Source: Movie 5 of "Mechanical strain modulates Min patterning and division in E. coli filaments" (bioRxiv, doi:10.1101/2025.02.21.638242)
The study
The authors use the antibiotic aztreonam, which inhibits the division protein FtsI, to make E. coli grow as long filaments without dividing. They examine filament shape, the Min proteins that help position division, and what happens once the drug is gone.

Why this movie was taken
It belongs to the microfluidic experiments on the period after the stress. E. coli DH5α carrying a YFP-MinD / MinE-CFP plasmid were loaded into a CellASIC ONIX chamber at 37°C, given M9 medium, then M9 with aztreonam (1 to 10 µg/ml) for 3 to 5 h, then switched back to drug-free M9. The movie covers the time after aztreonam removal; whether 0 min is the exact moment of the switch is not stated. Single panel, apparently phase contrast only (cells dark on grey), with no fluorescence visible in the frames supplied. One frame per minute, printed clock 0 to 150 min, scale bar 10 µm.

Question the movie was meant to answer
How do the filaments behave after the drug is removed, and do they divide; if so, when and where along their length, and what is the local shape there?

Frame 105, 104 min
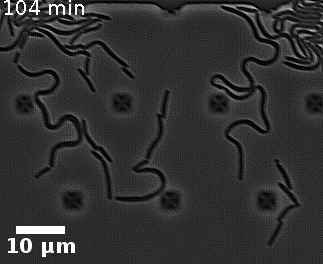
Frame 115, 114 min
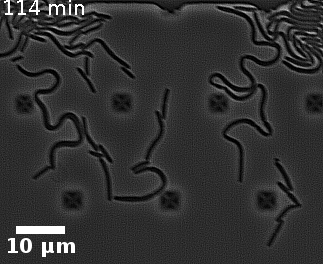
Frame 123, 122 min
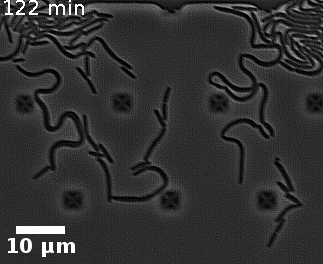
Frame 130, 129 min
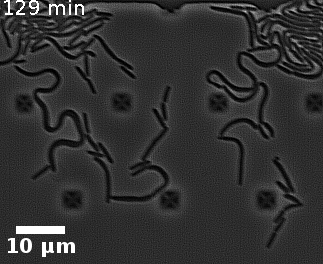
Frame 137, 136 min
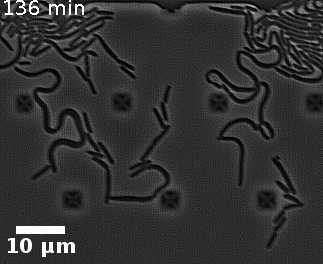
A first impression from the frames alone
Septa come in closely spaced groups around a bend, about 3 µm to its side, rather than one cut at the bend. Seen: the central filament parts about 3 µm from its kink (about 96-98 min) and then at the kink (107-109 min). The looped filament's lower corner divides (about 109-118 min), and a notch appears about 3 µm behind the new pole on both sides, nearly mirror-symmetric. The hairpin shows a cut beside its loop and probably a second notch nearby. Meanwhile the long smooth arms of the same filament show no cut. Inference: a bend may nucleate a local ladder of usable sites, for example by pinning a Min oscillation node or antinode or a nucleoid gap, with the spacing set by the Min wavelength or a minimum cell size. Alternatively, septa are regularly spaced everywhere and are only noticed at bends because the pieces slip apart there. Scoring only whether a cut lies at peak curvature would miss this pattern.

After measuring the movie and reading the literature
Cuts cluster, but not only at bends
When filaments start dividing again, several cuts can appear a few micrometres apart around a sharp bend, but this happened at only some bends and similar spacing also occurs away from sharp bends, so a bend-made group is not established.

The decisive tests are missing. No division-protein, DNA or membrane signal exists for these cells, and I did not measure curvature in the frame before each cut. The question, whether a bend creates a group of division sites, is therefore judged on position alone, in one movie.

The events described are largely real. The central filament is cut 2.4-3.1 µm to one side of its kink, then at the kink. The looped filament's lower-right corner opens with notches 2.6 and 3.2 µm to either side, appearing while the tip is still opening. The hairpin is cut 3.1 µm beside its curvature peak and gains a notch on each side of that cut.

It is not a rule. Of six sharp bends with a cut at or beside them, two have cuts on both sides (one with a clearly seen tip cut), one has a single flank, one is the hairpin, and two have none. Five of six interior bends of the left filament stay uncut. The central filament's upper arm is cut every 2.3-3.4 µm as far as 13.7 µm from its kink. Across three filaments and 17 cuts, cuts are clumped but no nearer to bends than shuffled positions (p at least 0.8).

Several results point the other way. All seven looped cuts lie within 3.3 µm of a bend, though 5.5 are expected (p=0.15-0.19). All three long filaments keep long stretches with no visible cut. The short filament was straight early, but three of its five cuts came at bends formed by then, and two central upper-arm cuts sit near mild curvature peaks at fr 104, so my shuffle on early shapes may miss a real link. Piece lengths do not differ overall (3.8 against 3.9 µm, p=0.20), but without the lower-right filament bend pieces may be shorter (p about 0.05).

The reading I favour, at about 0.6, is a series of potential sites that fire unevenly, so that a site at a bend has neighbours one spacing away. In one filament of Movie 3 MinD minima run evenly past a bend, and the preprint shows nucleoids in series on both sides of bends. The link to these cuts is inference. Hidden septa in smooth arms cannot be excluded.

The preprint already reports divisions favouring bends, n=125, and multi-site reversion into pieces of about 5 µm is known in uropathogenic E. coli. What remains new is two-sided flanking at two of six bends, too few to establish a bend effect. Mapping each cut against the shape just before it, with FtsZ and membrane markers, would settle it.

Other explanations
1. A bend activates a local ladder (the finding). For: symmetric flanks at 2 of 6 cut bends, looped cuts 7/7 within 3.3 µm (5.5 expected, p=0.15-0.19), uncut arms. Against: 2 of 6 without flanks, ladder in the central upper arm, pooled shuffle. About 0.2, not excluded.
2. Hidden septa in smooth arms. For: in the looped filament the flank notches reach only 3.3-5.6 grey levels and two arm bumps reach 3.0-3.3. Against: thin filaments show septa of 5-21 grey levels. Contributor, about 0.4.
3. A bend picks which serial site fires first (the paper's view, n=125). Compatible with the best explanation. My 17 cuts show mean curvature 0.30 against 0.29 /µm random, but on early-frame shapes, so this does not contradict the paper.
4. Constriction and sliding make the bend. For: new angles appear at sites cut later in the short, central and lower-right filaments. Against: the hairpin predates division; order of constriction and angle not measured. Contributor, about 0.3.

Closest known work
Nearest is the source preprint 10.1101/2025.02.21.638242 (passages and Figs 5, A2, A6 opened): same experiment, divisions enriched at bends, serial MinD and nucleoid pattern; no flanking groups described.
Nearest other paper, PMC9233674 (opened): uropathogenic E. coli filaments revert by cuts at multiple sites, pieces average 4.7-5.1 µm, about 3.5 µm per nucleoid; authors infer several sites primed beforehand. Same: asynchronous multi-site cutting and similar piece size. Differs: strain, cause of filamentation, no bend analysis in the passages read.
PMC4429545 and PMC4396457 (not opened): reviews of Z-ring placement. Wehrens et al., ref. 32 of the source, not found or opened.
Left as new: only the two-sided flanking cuts at 2 of 6 cut bends. Searches covered titles and abstracts.

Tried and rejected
Not run: a shuffle using curvature in the frame before each cut, at several bend thresholds; it is the test most needed from this movie. An automatic septum detector worked in thin filaments but not reliably in the looped one, so absence of septa in its arms cannot be claimed. Its signal at the corner tip (fr 108-119) is confounded by tracing across the tip. The fr 104 central trace had slip-made curvature at the first cut and side cut, so fr 84 was used, at the cost of missing later bending. Self-crossing peaks discarded. Dropped from my first draft: equal piece length as firm evidence, the lower-right filament as a straight control, and the claim that the lattice is filament-wide in visible cuts.

